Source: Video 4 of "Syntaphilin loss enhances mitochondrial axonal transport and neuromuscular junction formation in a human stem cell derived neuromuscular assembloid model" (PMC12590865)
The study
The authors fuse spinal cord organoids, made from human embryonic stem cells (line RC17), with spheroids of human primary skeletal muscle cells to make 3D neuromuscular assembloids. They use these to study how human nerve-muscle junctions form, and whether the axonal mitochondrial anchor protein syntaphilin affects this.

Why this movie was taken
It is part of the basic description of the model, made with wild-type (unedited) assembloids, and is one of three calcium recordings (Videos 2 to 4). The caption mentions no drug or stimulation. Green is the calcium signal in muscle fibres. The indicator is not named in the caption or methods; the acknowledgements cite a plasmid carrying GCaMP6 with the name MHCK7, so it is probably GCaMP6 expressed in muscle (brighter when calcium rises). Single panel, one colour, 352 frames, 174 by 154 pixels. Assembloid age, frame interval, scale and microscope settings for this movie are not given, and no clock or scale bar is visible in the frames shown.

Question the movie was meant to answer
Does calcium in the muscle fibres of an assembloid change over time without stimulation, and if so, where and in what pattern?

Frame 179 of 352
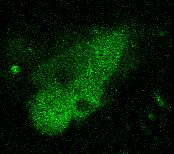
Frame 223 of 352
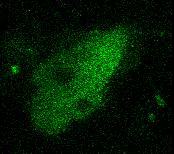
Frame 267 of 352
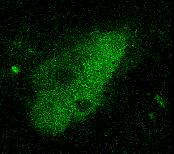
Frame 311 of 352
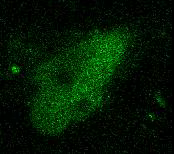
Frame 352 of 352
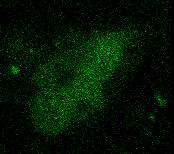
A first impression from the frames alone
Muscle changes from brief full transients to held calcium plateaus, then to weak cycling that never fully clears. Seen: until about frame 135 the muscle fires and clears within one or two frames. Later it holds calcium up for several frames (around 195-202) and ends with peaks under half the opening height, slow falls and incomplete lows (311-352). Fading sensor should lower highs and lows together, and the outside profile loses only about a third. Established: fatigued fibres show smaller peak calcium and higher calcium between contractions. Inference: this unstimulated muscle may be driving itself into a fatigue-like state, or light damage may be doing the same. The background describes no change of state during a recording.

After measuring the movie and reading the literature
Restless lab-grown muscle changes its calcium rhythm
In one unstimulated lab-grown human muscle body, near-constant brief calcium pulses give way to held-up calcium and then to small, slowly clearing pulses; dye fading cannot make that shape change, but one body in one recording cannot tell fatigue from light damage or a changed nerve signal.

The cause is untested. This is one muscle body in one movie, without a recovery period or stated light dose, so fatigue, light damage and changed nerve drive cannot be separated.

What is seen is a real change in calcium behaviour. An unstimulated body first fires brief pulses almost every second frame, close to the sampling limit. Peaks then shrink from about 181 to 85 grey levels. In frames 1-132, 32 of 51 falls lose most of their height in a single frame, and 8 of 10 in frames 133-176. In frames 177-264 only 5 of 22 do, in 265-308 only 1 of 13, and in 309-352 none of 16. The result is similar with bleach correction and with strict, loose or no exclusion of re-triggered falls. Slow fading scales a peak and its next frame together, so it cannot create this; artificially fading the early trace leaves its autocorrelation unchanged. Focus and position are stable.

The first reader's three phases hold, but they are not one gradual slowing. During the plateau phase the body can still empty in a single frame: 123 to 42 at frame 203, and 88 to 32 at frame 258. Clearance was therefore still available, and plateaus are better read as held or repeated release. A simulation with constant decay also mimics part of the pattern when firing nears one event per frame. Only from about frame 265 are falls consistently slow. Rises stay abrupt to the end, so triggering survives. Raw lows barely move, but their spatial pattern increasingly resembles the active muscle: 16-32% of peak late against 0-4% early, with the early value low partly by construction. No frame after 258 returns to the early resting pattern.

Other movies do not repeat it (0 of 2). A sparse Video 3 cell keeps height and quick falls in most of 28 events; a Video 2 fibre grows more active without slowing, which counts against a simple activity rule. Exposure is not matched.

The nearest opened paper shows lower peaks, raised lows and probable slower reuptake in mouse fibres fatigued by stimulation. What remains new is the unstimulated assembloid setting. The source paper says only that calcium waves were observed; Figs 1-3 and Supplementary Figs 3-4 contain no calcium data.

My verdict: the observation is confirmed with its timing corrected. True slowing of calcium removal in the last 90 frames is about 60% likely, and self-driven fatigue about one in three or less.

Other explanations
1. BLEACHING ONLY. For: left spot loses about 40%, so part of peak loss may be fade. Against: slow scaling leaves fall fractions and autocorrelation unchanged. <5% for the shape change.
2. PHOTODAMAGE / FAILING CELL. For: one-way, follows light dose, one cell. Against: Video 3 cell stays brisk over 352 frames, but equal dose and same recording not shown. About 35%.
3. FUSED OR ALIASED FIRING / CHANGED DRIVE. For: explains the middle plateaus well, since fast full falls survive to frame 257; a constant-decay simulation with period near 1 frame gives positive autocorrelation. Against for the end: cycles of about 5 frames, fewer visible onsets, 0 of 16 fast falls in 309-352. Likely for the plateaus (about 60%); about 25% as the whole explanation.
4. FOCUS OR DRIFT. Stable spot and hole contrast. <3%.
5. SENSOR SLOWNESS. It reports fast falls in this body to frame 257. <5%.

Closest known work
PMC11481000 (opened), nearest: mouse FDB fibres, one tetanus per s for 3 min; tetanic calcium falls in fatigable fibres, unstimulated calcium rises 25 to 107 nM, slower reuptake proposed. Same: lower peaks, raised lows. Differs: forced stimulation, adult mouse, ratiometric dye, and an initial rise in peak not seen here.
PMC6060763 (opened): resting calcium rises during intermittent stimulation, attributed to leak or slower reuptake, recovers in seconds.
PMC4337710 (opened): human myobundles, same MHCK7-GCaMP6 reporter, spontaneous and evoked transients; no within-recording slowing in passages read.
PMC6516829 (opened): human 3D nerve-muscle co-culture, MHCK7-GCaMP6; mainly evoked transients, spontaneously active fibres subtracted; no slowing in passages read.
PMC13337066 (opened): neuromuscular organoids, spontaneous contraction; calcium kinetics there are neural.
PMC8233665 (tried, not available): title cited in PMC13337066, fatigue-like contractile decline in DMD iPSC myotubes.
Left as new: the sequence arising without external stimulation in one assembloid muscle body.

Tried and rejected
Duplicates: none. Focus loss. Bleach-only shape change. My first reading, one gradual slowing from about frame 177: rejected, because fast full falls persist to frame 257. Separate left and right lobes: at equal raster rows they correlate 0.95-0.98; round lobe against top arm is lower (0.80 to 0.53), so a top-bottom wave or partly separate lobes is not excluded. Video 3 as a crop of the same recording: slow drift partly correlates, frame jitter does not. Autocorrelation alone as proof of slowing: rejected, since aliasing can mimic it, and it returns to +0.07 in the last window.

